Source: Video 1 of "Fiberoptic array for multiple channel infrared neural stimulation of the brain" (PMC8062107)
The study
The authors build a rapidly switched array of optical fibers that delivers pulsed infrared light (about 1870 nm) to several cortical points, and test it in anesthetized monkeys using intrinsic optical signal imaging.

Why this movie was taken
It tests patterned stimulation of rhesus macaque visual cortex. A linear array of nine touching 200 µm fibers (centers 240 µm apart) rests on a quartz coverslip over the exposed brain. Fibers are switched on one after another, from one end of the array to the other, with a 250 ms pulse train each (500 ms in Video 2). No dye or transgene is used: the cortex is lit with red light (about 632 nm), and grey level shows reflectance change from a pre-stimulus baseline; darker means less reflected light, as with oxygen-poor blood. Trials are averaged. Imaging is at 4 Hz; the red number is seconds from the start of imaging. Field of view 5 mm. The array blocks part of the view.

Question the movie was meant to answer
Does cortical reflectance change during and after sequential stimulation, and if so where and when?

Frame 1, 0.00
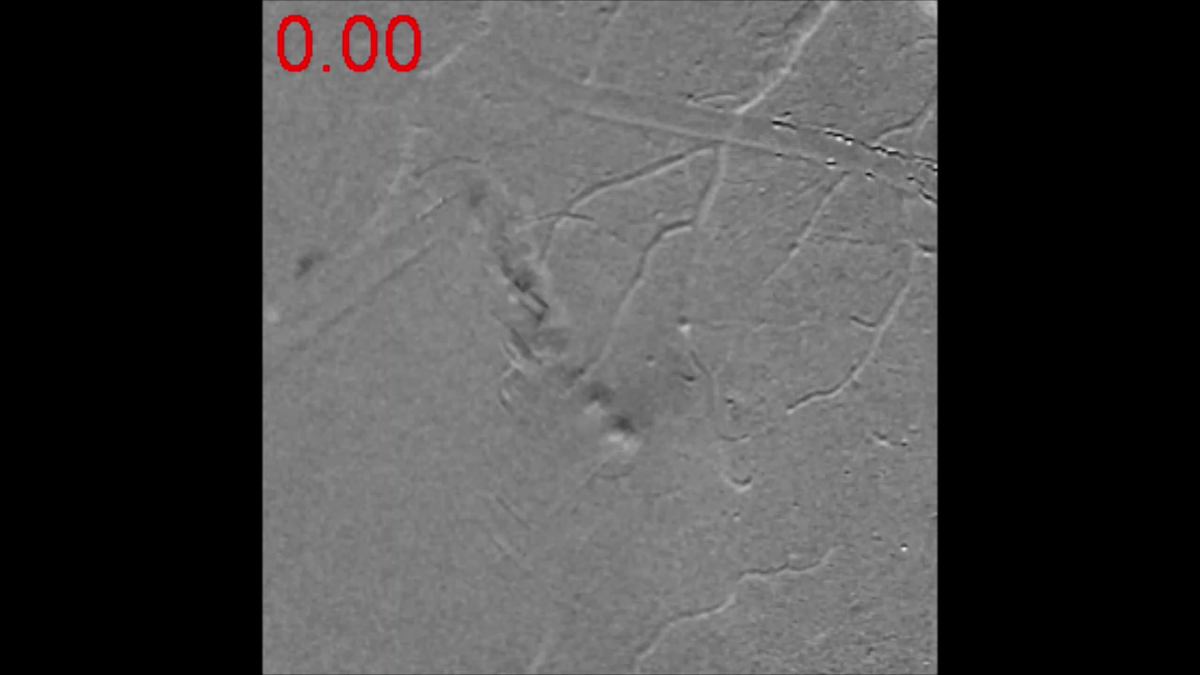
The tissue is visual cortex of an anesthetized macaque, where neurons and astrocytes are supplied by a pial network that sends small vessels down into the cortex. A broad surface vessel and its finer branches cross the exposed cortex beside the fiber array; whether each is artery or vein cannot be told here. When neurons fire, restoring their ion gradients uses oxygen, so deoxyhemoglobin can rise locally and absorb more red light; dilating arterioles then change blood volume and oxygenation over seconds. Reflectance therefore reports activity indirectly, through blood and light scattering.

The fibers will probe this coupling point by point. Water in the upper few hundred micrometres absorbs 1870 nm light, and in other preparations the rapid heating depolarizes membranes, probably through capacitance changes and perhaps heat-sensitive channels or calcium release.

The cortex now looks near baseline: most parenchyma is uniform, with no broad darkening. Vessels show paired light and dark edges, which suggests slight pulsation or brain movement against the reference rather than oxygen change. Small dark patches along the fiber tips, and a faint haze in the cortex beside the lower tips, are already present, so they cannot yet be credited to stimulation; displacement, baseline drift or spontaneous hemodynamics could produce them.

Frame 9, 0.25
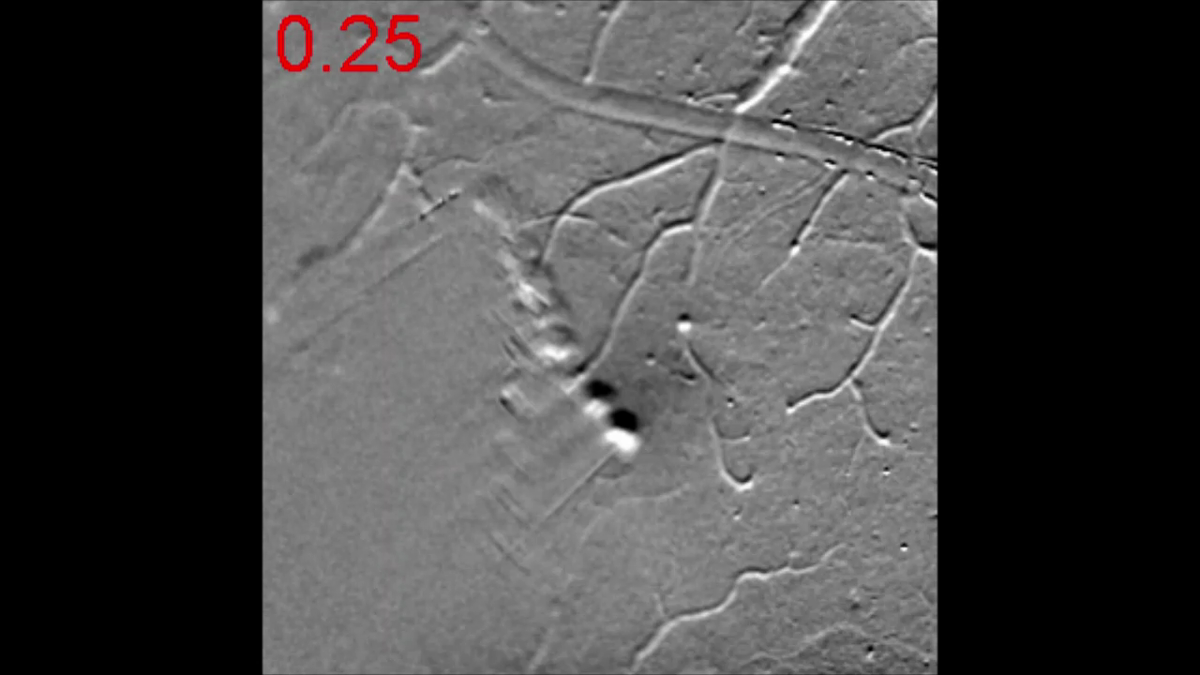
The cortex beside the lower fibers is darkening, probably the first tissue response to the pulses, while the whole brain also moves. The faint haze there deepens roughly threefold within a quarter second, and a small spot about 0.7 mm from the tips darkens as well, while parenchyma elsewhere barely changes. This darkening is broad and has no light partner, so displacement alone explains it poorly. Neuronal oxygen use could be raising deoxyhemoglobin, but in cat cortex infrared-evoked reflectance drops peaked 1 to 1.5 s after onset (PMC11297274), so direct heating that alters light scattering or vessels may contribute this early.

Surface vessels throughout the field, even far from the fibers, gain dark edges on one side and light edges on the other. Because blood absorbs red light, a displaced vessel darkens the tissue it moves over and brightens what it leaves, so brain pulsation from heartbeat or breathing has probably shifted the tissue. The paired spots at the lowest tips intensify in the same way and are best read as motion.

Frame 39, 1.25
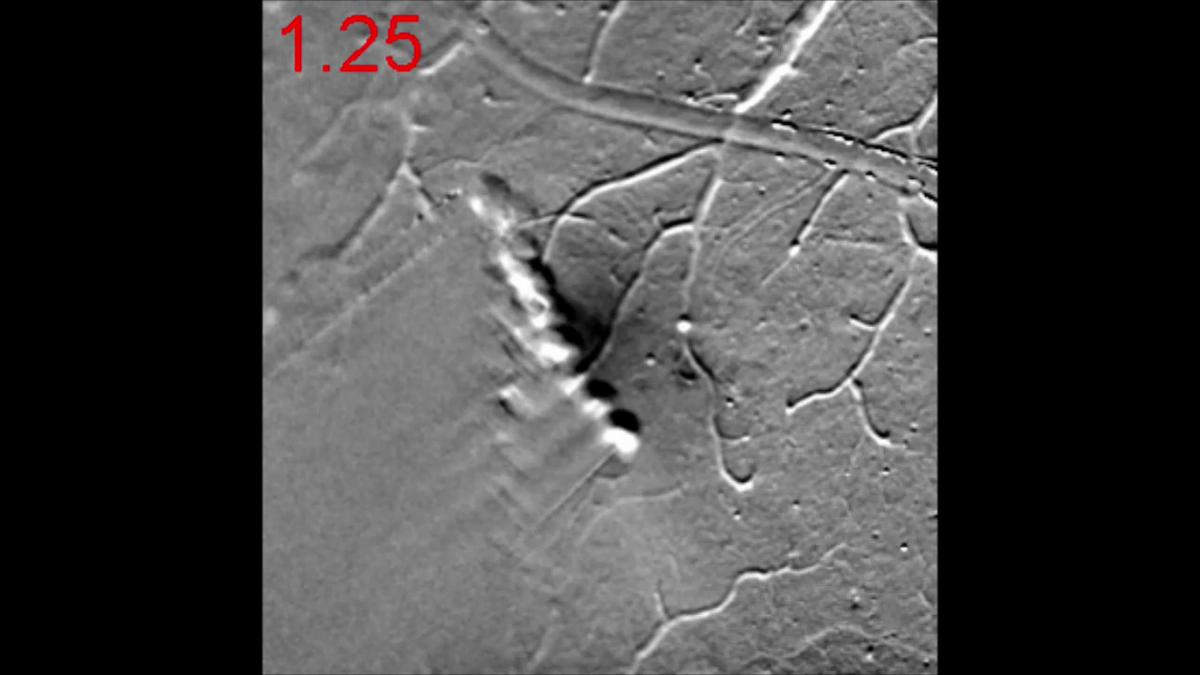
The red-absorbing response is moving up the array: cortex beside the middle fibers now darkens strongly while cortex beside the lower fibers begins to recover. The lower haze deepens until about 0.75 s and then eases. The parenchyma between the middle tips and the neighbouring surface branch starts to dim by 0.5 s, keeps darkening at every sample and by 1.25 s is clearly the darkest tissue, most strongly against the tips. Vessel edges across the field strengthen to about 0.75 s and then ease, so motion does not explain darkening that keeps growing here while it fades lower down.

This order fits fibers switched on one after another toward the upper end. Firing neurons could be raising deoxyhemoglobin by using oxygen, or local blood volume may be increasing. Direct heating, which can alter scattering and vessel tone without spikes, remains possible, and some tip motion darkens the thin strip against the fibers. The small spot about 0.7 mm from the lower tips darkened in step with the lower haze and stays dark.

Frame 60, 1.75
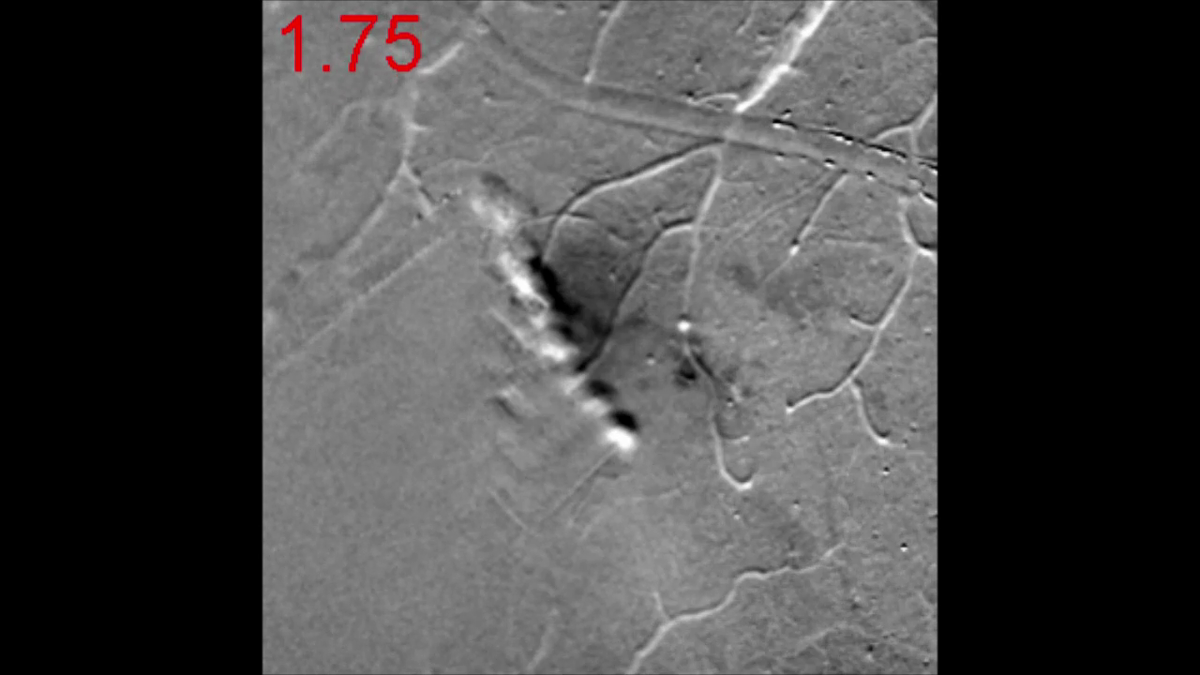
The cortex beside the array passes its red-absorbing response toward the upper fibers. The haze beside the lowest tips has faded to about half its earlier depth, the tissue beside the middle tips is darkest at 1.50 s and is now easing slightly, and the darkening fills more of the parenchyma between the upper-middle tips and the two nearby surface branches. Meanwhile, paired vessel edges and the spots at the lowest tips fade, so the brain is probably settling back toward its baseline position. A dark zone that advances as displacement eases strengthens the case for increased deoxyhemoglobin or blood volume driven by stepped stimulation, although neighbouring responses overlap.

Weaker dark patches also emerge in parenchyma about 1.5 mm from the tips, faint at 1.50 s and clearer by 1.75 s. Direct heating should not reach that far. In visual cortex, horizontal axons link patches at such distances, so synaptic recruitment is possible, but spontaneous vascular fluctuation or blood draining through shared vessels could look the same.

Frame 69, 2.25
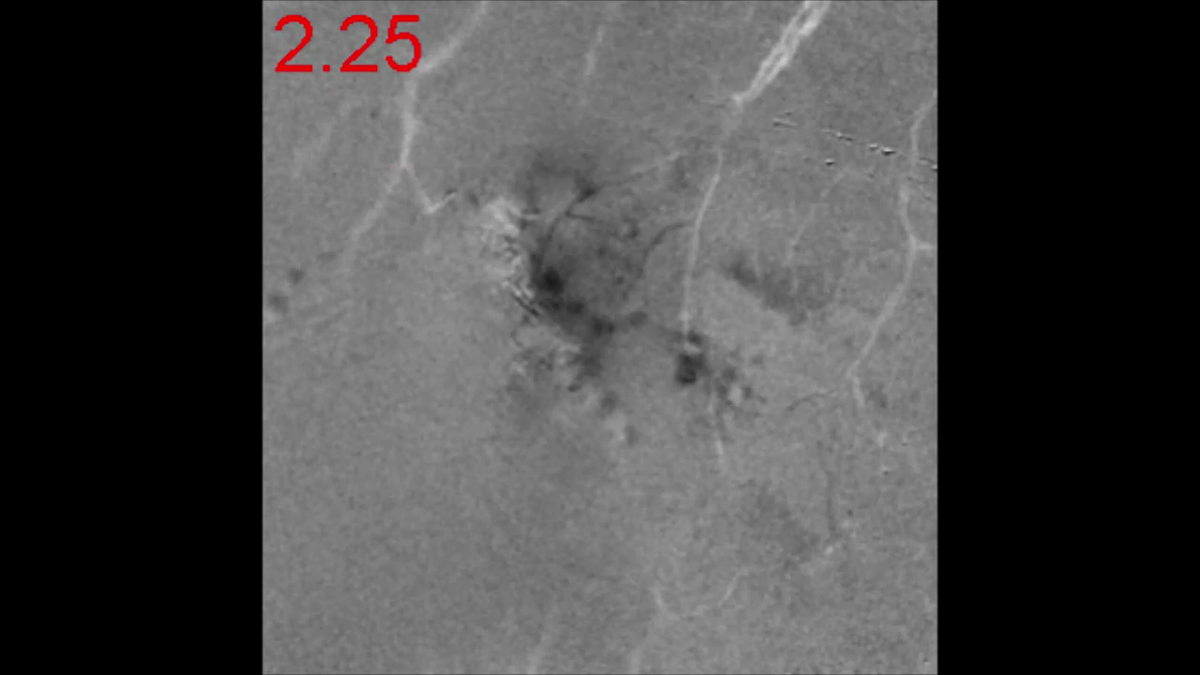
The cortex has nearly returned to its baseline position, leaving a clear view of the red-absorbing response crossing the upper surface branch. Paired vessel edges and the spots at the lowest tips almost vanish, confirming that displacement drove them. Parenchyma above the upper branch, not dark until now, darkens within half a second, cortex beside the upper-middle fibers stays dark, and tissue beside the middle fibers has recovered to about half its greatest depth. This sequence fits stepped stimulation, with deoxyhemoglobin or blood volume probably rising near newly heated tissue and clearing behind it.

Fine branches bordering the dark zone now look dark without a bright partner edge, so their blood probably carries less oxygen or they have widened. Some other vessels stay light along their length, perhaps with more oxygenated blood or less volume, although residual motion could contribute.

The small spot about 0.7 mm from the lower tips is no darker than at 1 s; it only looks sharper because vessel edges no longer cross it. The patch about 1.5 mm away is also still present, so displacement does not create it, but synaptic recruitment and shared vascular responses remain equally possible.

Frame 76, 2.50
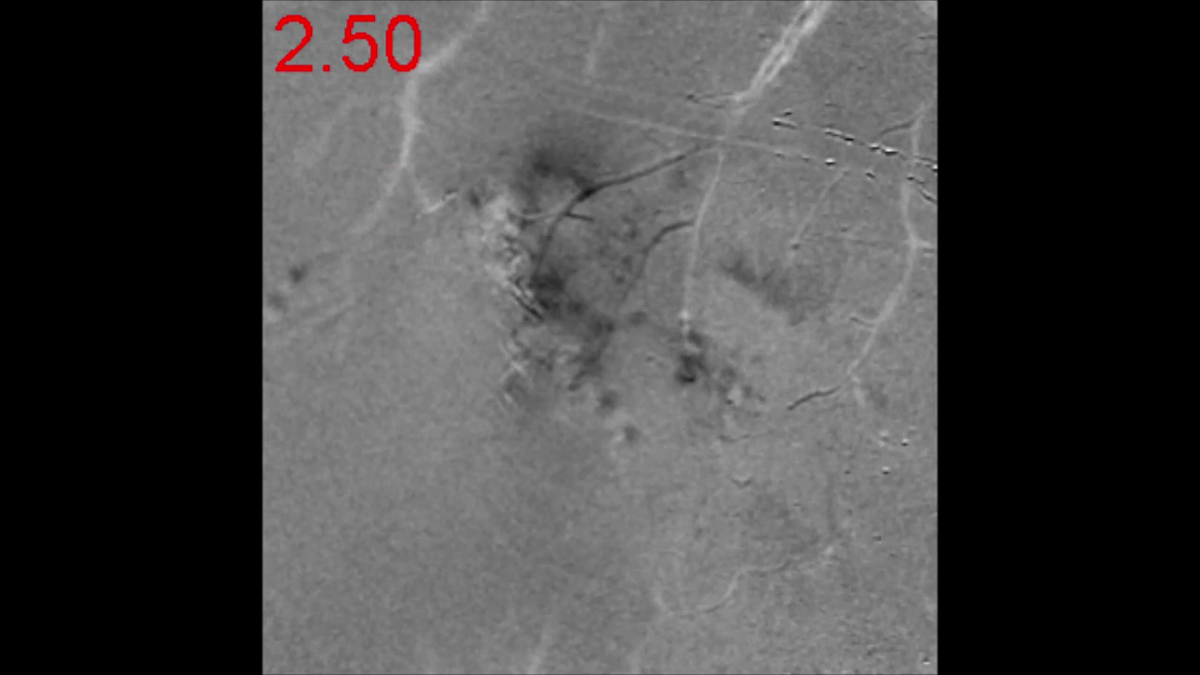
The red-absorbing response is strengthening in cortex beside the uppermost fibers while easing beside the middle ones. Parenchyma above the upper surface branch darkens into a distinct core, and the darkness beside the middle tips fades. This handover fits stimulation reaching the array's upper end: deoxyhemoglobin or blood volume is probably rising near the latest pulses, while inflowing oxygenated blood may be starting to clear the earlier site.

The upper branch darkens across its width up to its junction with the trunk, and the middle branch also stays dark, although the two leave the dark zone at different angles. Displacement gives paired edges with little net change, so these branches probably are veins receiving oxygen-poor blood from the responding cortex, or they have widened. The brain has also shifted slightly: a branch running across the cortex well over a millimetre away turns dark, and motion explains that better, because it does not drain the dark zone.

The small spot about 0.7 mm from the lower tips is starting to fade, and the patch about 1.5 mm away holds without growing, so its origin remains unresolved.

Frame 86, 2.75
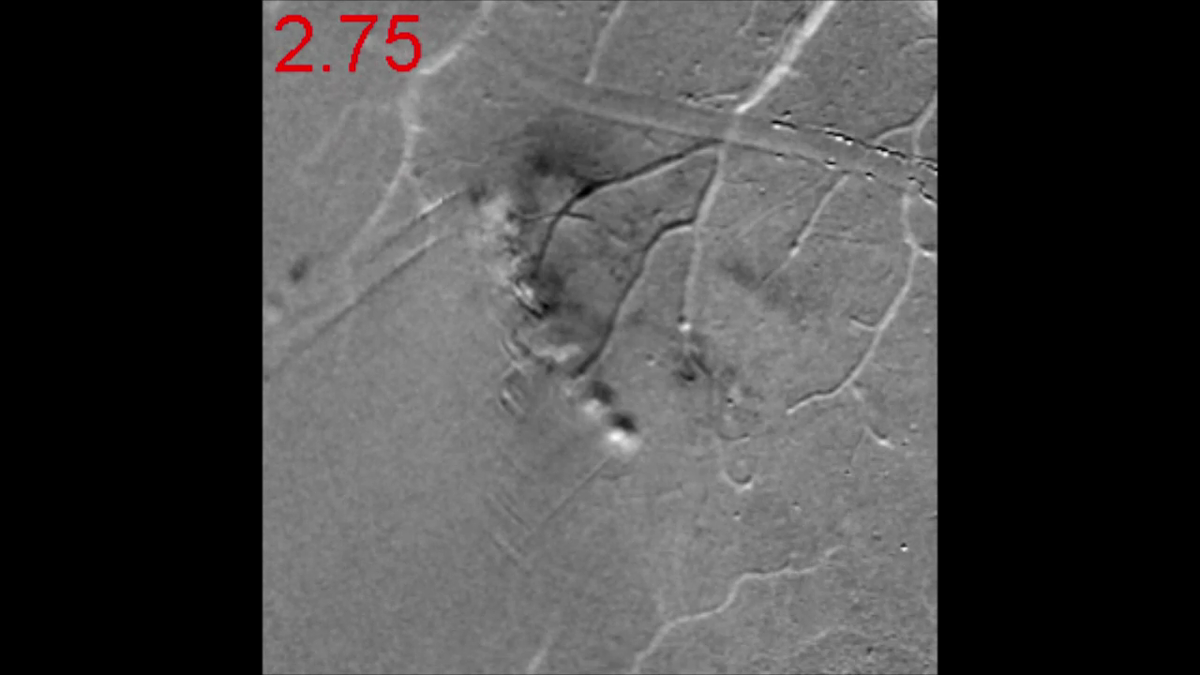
The red-absorbing core beside the uppermost fibers reaches its greatest depth while the cortex moves off its baseline position again, probably with the next breath. Vessels across the field regain paired dark and light edges, and the spots at the lowest tips return. Displacement grew to about 0.75 s, settled by 2.25 s and has now recurred. That slow rhythm suits ventilation better than heartbeat, although 4 Hz sampling could disguise a faster pulse. To survive trial averaging, the movement must be partly locked to trial timing.

The core darkens further through this shift, so deoxyhemoglobin or blood volume is probably still rising there. Parenchyma beside the middle fibers lightens a little, continuing a recovery that began before the movement, so oxygenated blood is probably arriving. The light and dark strip against the lower-middle tips changes abruptly and belongs to the displacement.

The small spot about 0.7 mm from the lower tips keeps fading, and the patch about 1.5 mm away weakens slightly. The spot was already fading when the brain was still, so part of this is probably a real decline, but neither change supports synaptic recruitment.

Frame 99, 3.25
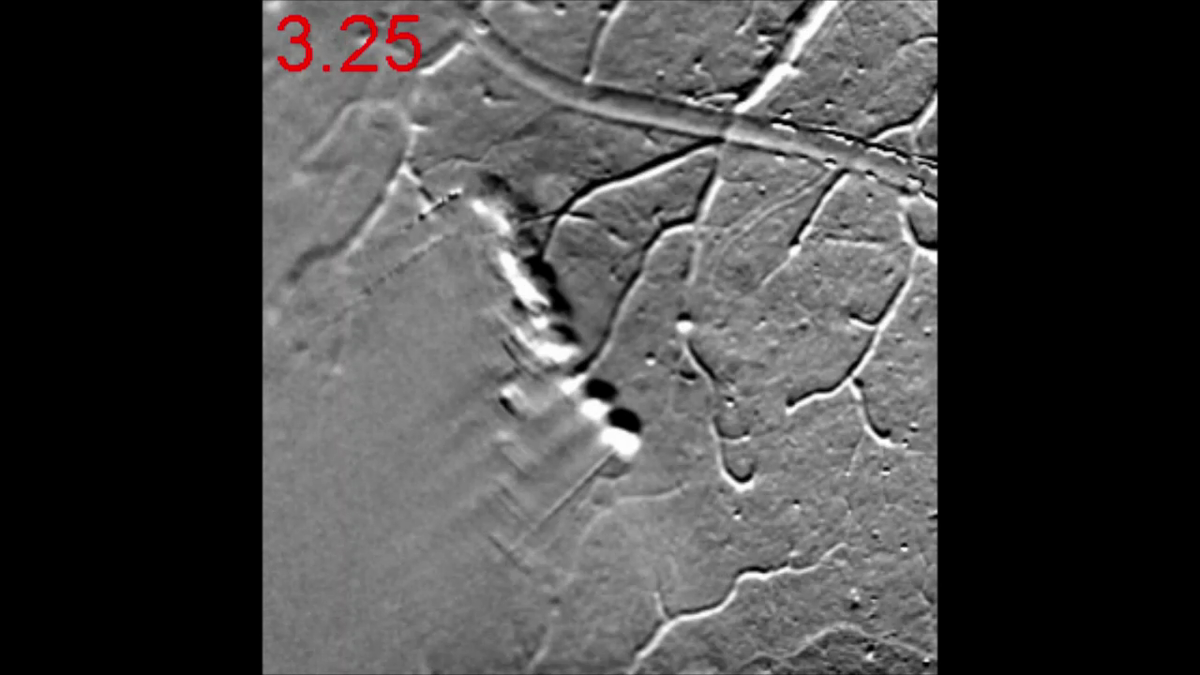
The brain is swinging much further from its baseline position, and the core beside the uppermost fibers is beginning to recover beneath this movement. By 3.00 s almost every surface vessel has strong one-sided dark and light edges, and by 3.25 s these are bolder still, with most pairs dark on the same side, so the cortex is probably moving together with the breath. The intense dark and light spots at the fiber tips grow in step and cannot be read as new activation.

The core loses about two fifths of its depth by 3.25 s but is still plainly darker than the same tissue at 0.75 s, when the brain was about as far displaced. The upper and middle branches are also darker across their width than they were then, so they probably still carry oxygen-poor blood away from the responding cortex. Cortex beside the middle fibers holds its remaining dimness, while cortex beside the lowest fibers has lost most of the darkening it showed at 0.75 s. Inflowing oxygenated blood clearing deoxyhemoglobin in the order the fibers were used would explain this staggered recovery.

The remote patches are faint here, where vessel edges and fine texture also obscure them.

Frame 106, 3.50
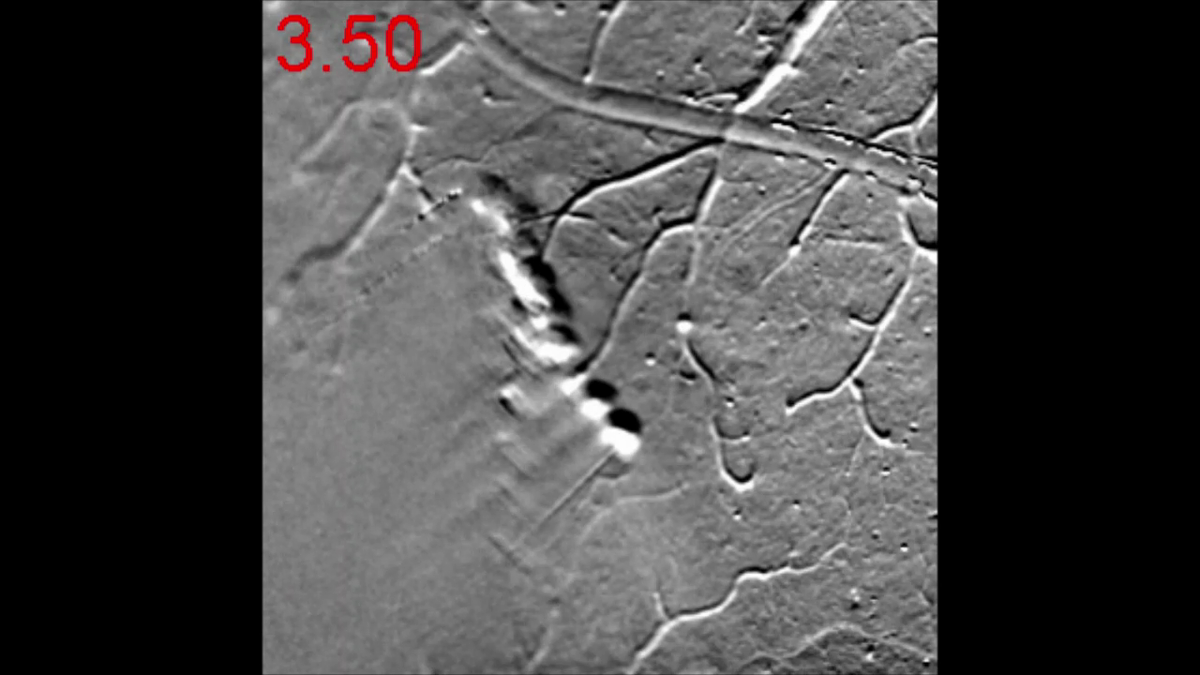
The cortex beside the upper and middle fibers is recovering while the brain pauses near the far end of its excursion. Vessel edges throughout the field and the spots at the lowest tips keep nearly the same contrast, as they could between inflation and deflation of the lungs. Against this steady background, parenchyma above the upper branch loses about a quarter of its remaining darkness, and the tissue between the two nearby branches and beside the middle fibers lightens a little. The middle branch also becomes less dark.

Because displacement barely changes, this lightening probably reports falling deoxyhemoglobin or blood volume, as arriving oxygenated blood clears the sites used last. The dark remnant against the top tip may still be partly displacement. The patch about 1.5 mm away does not darken, so this interval adds no support for synaptic recruitment.

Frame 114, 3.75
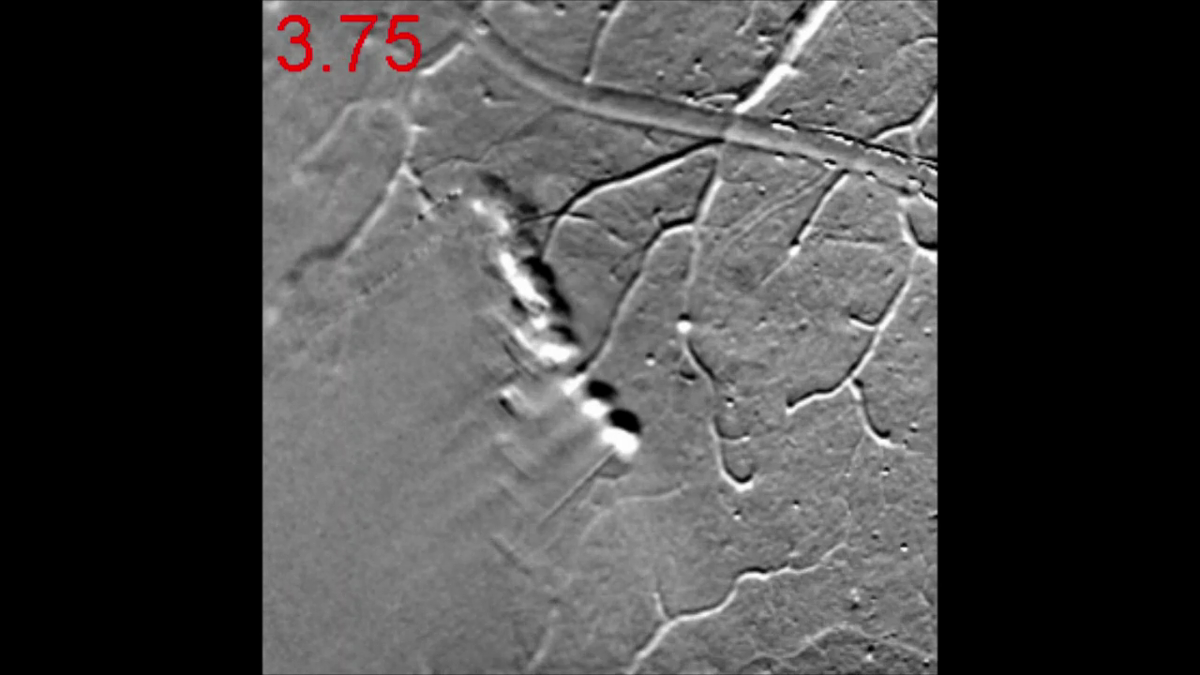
The cortex beside the array keeps recovering as the brain begins to return from its excursion. Surface vessels and the spots at the lowest tips lose roughly a tenth of their one-sided contrast together, which is the slow start of a swing back, as passive deflation of the lungs would produce. Parenchyma between the two nearby branches and beside the middle fibers lightens further, the core above the upper branch fades to about a third of its greatest depth, and the middle branch continues to lose its darkness.

The lightening of parenchyma is broad and is strongest where tissue had been darkest, whereas returning motion mainly weakens paired edges. Falling deoxyhemoglobin or blood volume is therefore the likelier cause, although the strips against the tips mix both. No remote patch grows in this interval.

